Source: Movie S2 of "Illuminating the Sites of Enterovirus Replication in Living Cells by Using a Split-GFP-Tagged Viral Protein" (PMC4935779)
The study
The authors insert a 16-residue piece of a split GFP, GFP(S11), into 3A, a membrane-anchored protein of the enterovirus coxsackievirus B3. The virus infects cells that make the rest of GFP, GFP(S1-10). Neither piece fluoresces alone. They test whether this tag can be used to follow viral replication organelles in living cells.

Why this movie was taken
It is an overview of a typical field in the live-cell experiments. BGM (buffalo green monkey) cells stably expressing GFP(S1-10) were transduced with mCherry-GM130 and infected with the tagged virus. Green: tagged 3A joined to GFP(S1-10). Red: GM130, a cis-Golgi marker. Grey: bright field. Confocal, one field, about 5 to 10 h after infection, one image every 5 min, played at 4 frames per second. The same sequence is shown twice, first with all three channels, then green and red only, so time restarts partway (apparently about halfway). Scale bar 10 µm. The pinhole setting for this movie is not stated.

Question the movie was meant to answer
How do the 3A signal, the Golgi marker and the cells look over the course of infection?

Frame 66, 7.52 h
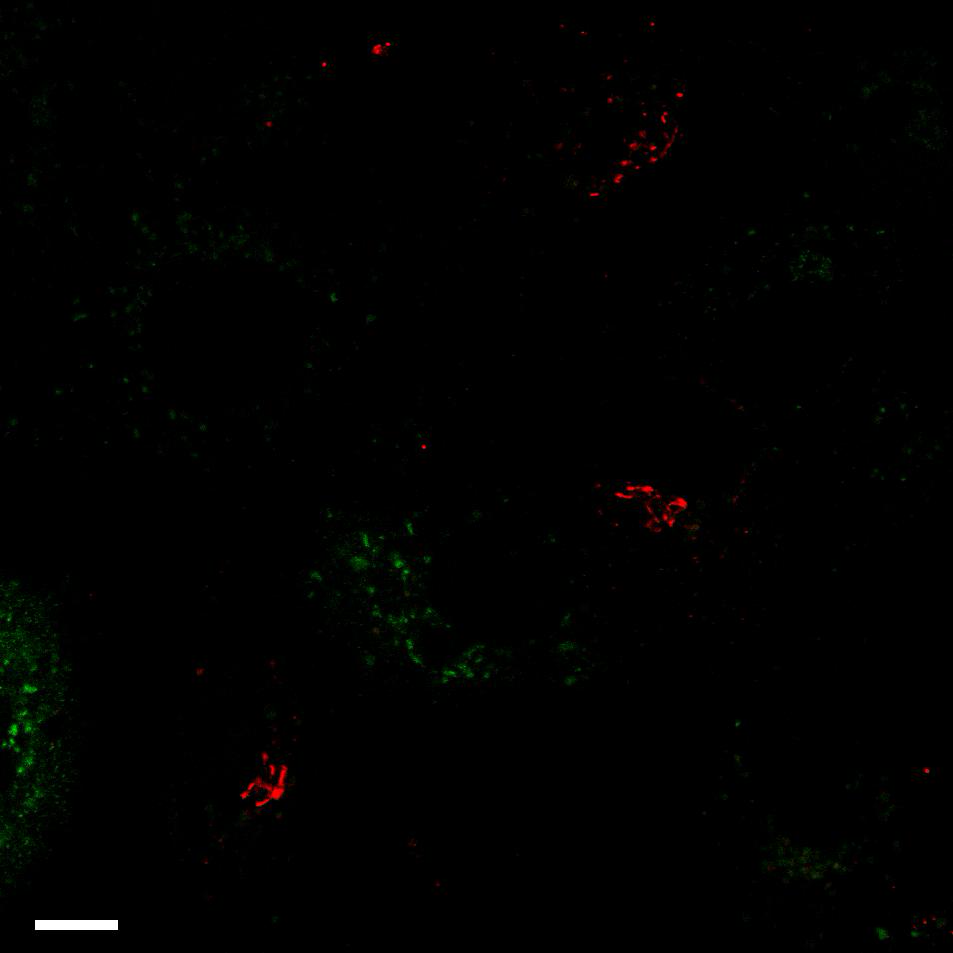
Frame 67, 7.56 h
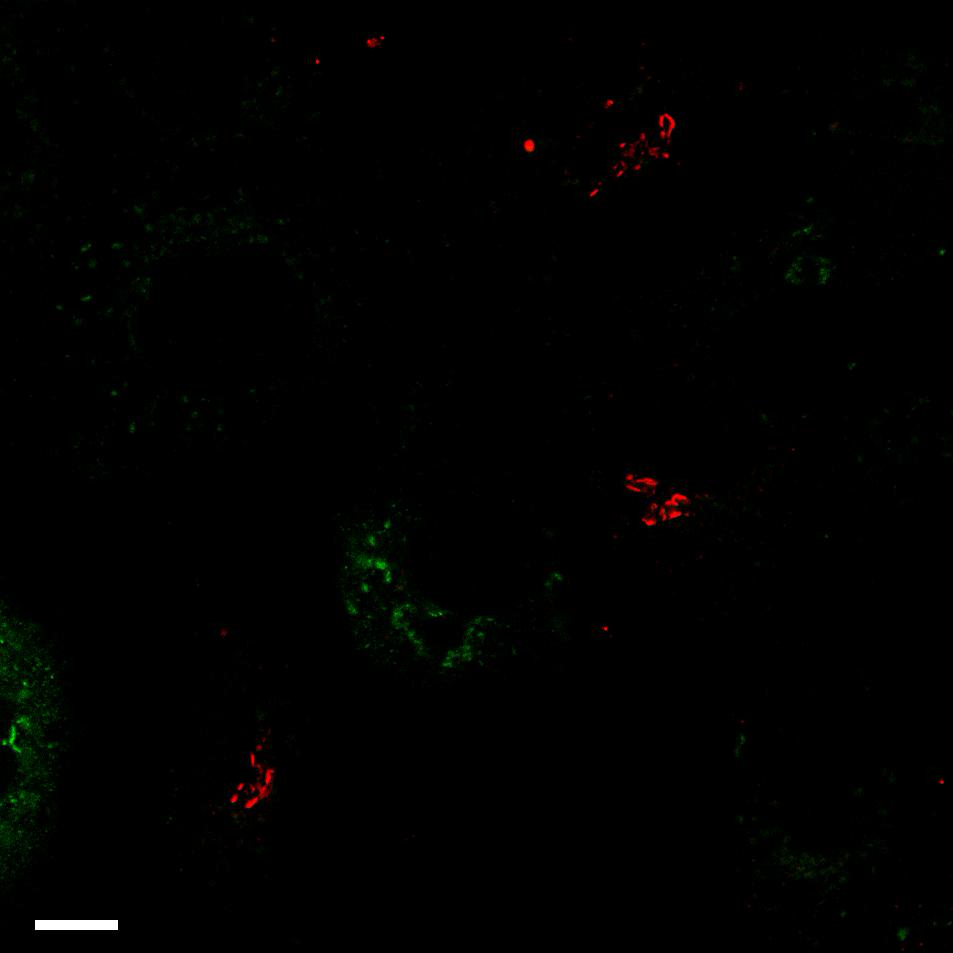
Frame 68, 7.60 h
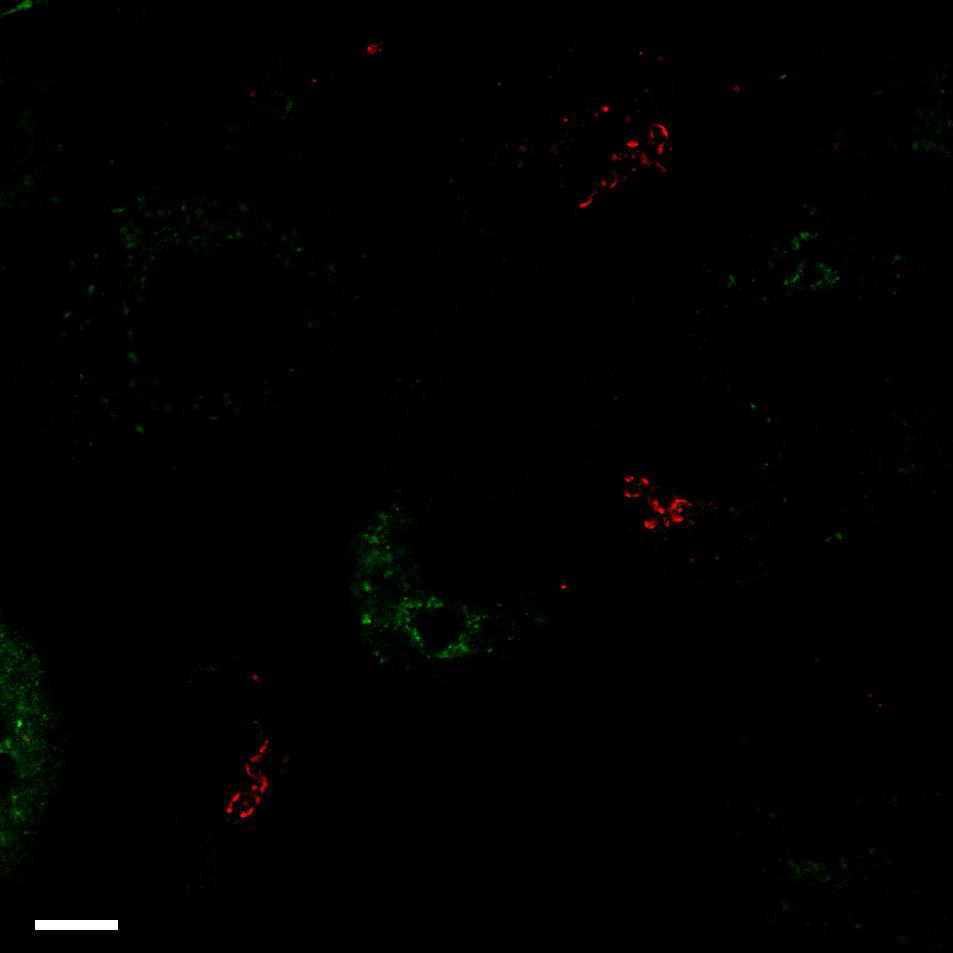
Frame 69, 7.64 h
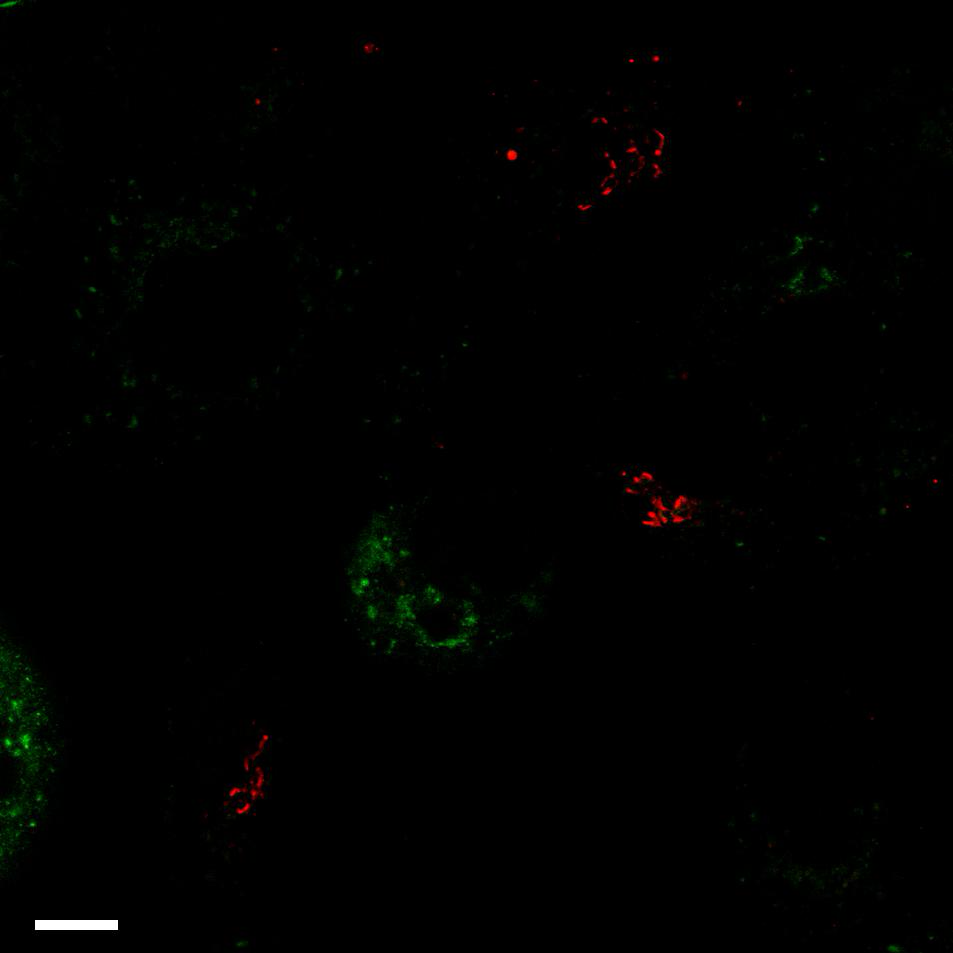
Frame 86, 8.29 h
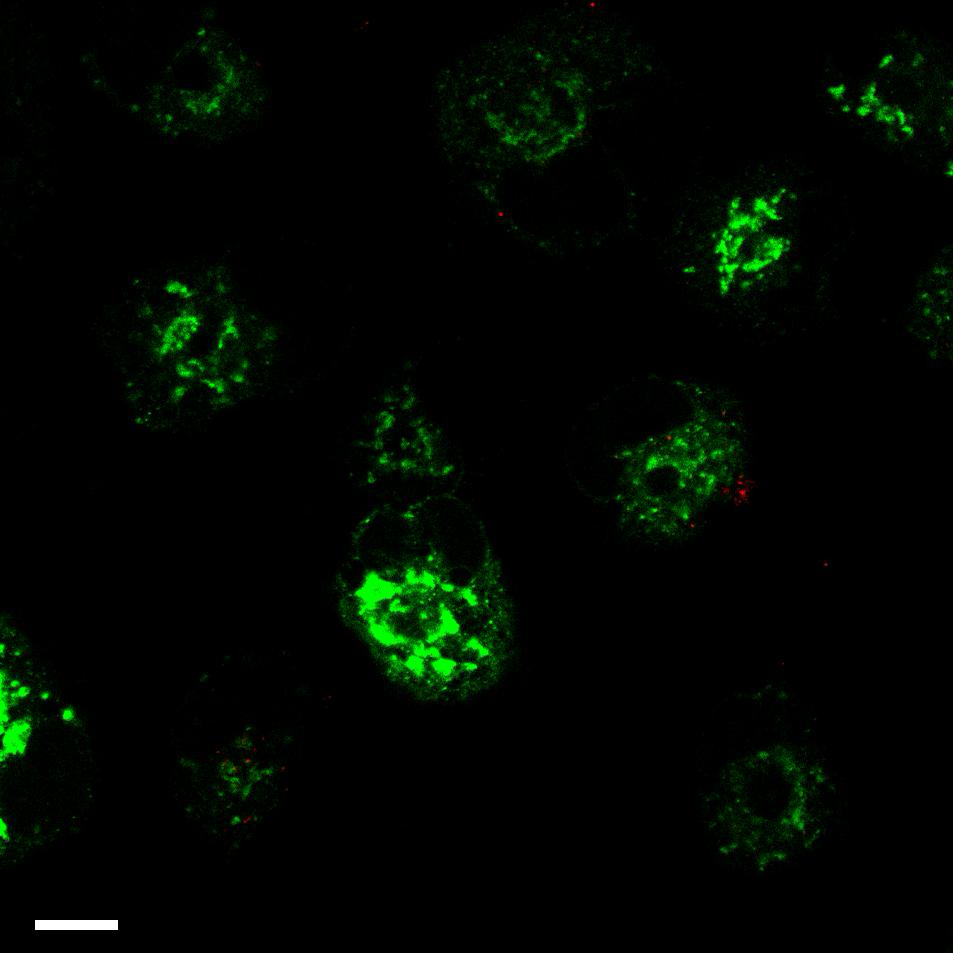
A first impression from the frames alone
3A membranes build a doughnut around a round 3A-free core next to the nucleus in at least three cells. Frames: the central cell forms a nearly closed 3A loop beside the nucleus by frame 68 and keeps it while signal rises. The right-of-centre cell shows a similar sharp round hole at frames 85-93, and the uppermost cell an arc around a dark centre from frame 85. In all three cells the nucleus lies elsewhere, so the hole is not the nucleus. Knowledge: the Golgi normally gathers around the centrosome. Inference: the core may be the centrosome region or a cluster of other organelles that excludes replication membranes, so these membranes may keep the cell-centre layout after GM130 is lost. A vacuole is the main alternative, and the cores need not all be the same thing.

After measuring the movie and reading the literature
Virus membranes briefly ring a spot beside nucleus
In one infected monkey cell the virus's replication membranes briefly close into a ring about 5 micrometres wide beside the nucleus, and in two of four cells with a labelled Golgi they first appear along a ring or loop that the Golgi already made.

The tests that the centrosome idea needs, a centrosome or endosome marker and z-stacks, do not exist in these data, so the identity of the core stays open.

One of the three named cells passes a strict check. In the central cell, dim unsaturated 3A closes into a loop 4-5 µm across at frames 68-75, with an almost black core. A blind ring search picks this position and beats shuffled signal at frames 68 and 71, not at 75. The nucleus lies above it. From frame 80 the core fills and lumps take over, so the loop lasts under an hour.

The other two are weaker. The right-of-centre cell keeps a 4 µm hole from frame 85 to 120, but it lies over dark granules, below the Golgi band, and is no rounder than shuffled clumps give. In the uppermost cell the cited frame is too late. Earlier, at frames 75-83, GM130 marks an open ring about 11 µm across and 3A appears on it. By frames 85-86, with GM130 faded, the core is 63-87% as bright as the ring, and the ring score at frame 80 is below the null median. A lasting empty core after Golgi loss is therefore not supported.

Movie S1, the only other movie, shows 3A first as a 3-4 µm ring at the GM130 site, which then fills; the same cell has another hole away from the Golgi. So 3A follows a Golgi ring or loop in 2 of 4 GM130-labelled cells; one does not and one was not measured. Holes have more than one cause.

The paper shows the pattern without discussing it: GFP-poor holes beside DAPI-stained nuclei in Figs 3B and 7C and a GM130 ring in a mock-infected cell in Fig. 5A. The layout thus does not need the virus. Golgi rings around the centrosome are known in COS1 monkey cells, and this virus's membranes arise partly from the trans-Golgi.

Seen: one clear early ring, and a shared Golgi outline in two cells. Inferred: that this reflects the cell centre. Untested: centrosome, microtubules, exclusion. Bright-field texture did not settle vacuole against cytoplasm in the central cell. Verdict: partly real, probably ordinary Golgi geometry plus unrelated gaps.

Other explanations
1. Several unrelated 3A-poor patches (granules, droplets, gaps between lumps), about 35% as the whole story. For: dark granules in the right core, right, left and upper-right scores within null, non-Golgi hole in Movie S1. Against: the central ring at frames 68 and 71 exceeds null in dim signal.
2. Vacuole, about 10% for the early rings. For: smooth sharp rings do occur late (central frames 110-130, right frames 100-120); central-core texture equals a bare patch. Against: no refractile edge; dim anti-3A colour inside comparable holes in Figs 3B and 7C, unless background.
3. Nuclear lobe, about 3% for most, 10-15% for the bottom-right core (as smooth as the nucleus at frame 10) and the Movie S1 left hole. Against: separate nucleus with nucleolus; DAPI absent from the holes in Figs 3B and 7C.
4. Vimentin cage or aggresome-like body, about 10%. Known for enterovirus B but with viral RNA inside (PMC6955253). Against as first cause: the GM130 ring in a mock cell. No vimentin label here.
5. Focus or saturation. A focus change may explain the filling at frames 83-85; saturation (0.09% of pixels early, much of it possibly the scale bar, 1.3-1.5% late) cannot make the frame 68-75 ring.

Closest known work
Nearest opened: PMC11930777 (by keyword), Golgi ring around centric recycling endosomes in sea urchin, citing the same layout around the centrosome in COS1 monkey cells; no virus. PMC6561026 (by keyword), same tagged virus, BGM and Vero cells, a large perinuclear replication cluster and membranes continuous with the trans-Golgi; no ring or centrosome in the passages read. What is left as new: a time sequence in 2 cells in which early 3A follows a ring- or loop-shaped Golgi outline. PMC6955253 (by keyword): round perinuclear vimentin compartment, but with replication inside. Not opened, search openings only: PMC8699624 (Zika toroidal viroplasm with microtubules at its core), PMC3779202 (EV71 aggresome-like replication sites).

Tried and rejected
The first ring search printed nothing; the second ran out of time before the left cell's later frames and the bottom-right cell. It beat null clearly only in the central cell at frames 68 and 71 (plus a trivial 0.10 vs 0.09 in the right cell at frame 71, before 3A rises there, and an off-centre gap in the uppermost at 85). Circle fits to GM130 alone were unstable, so concentricity is not claimed. The lower-left GM130 cell was not measured. Persistence of an empty core after GM130 loss was rejected on the core/ring values of a check. Late sharp rings were set apart. Movie S1 measuring failed in a check and was redone in a check.

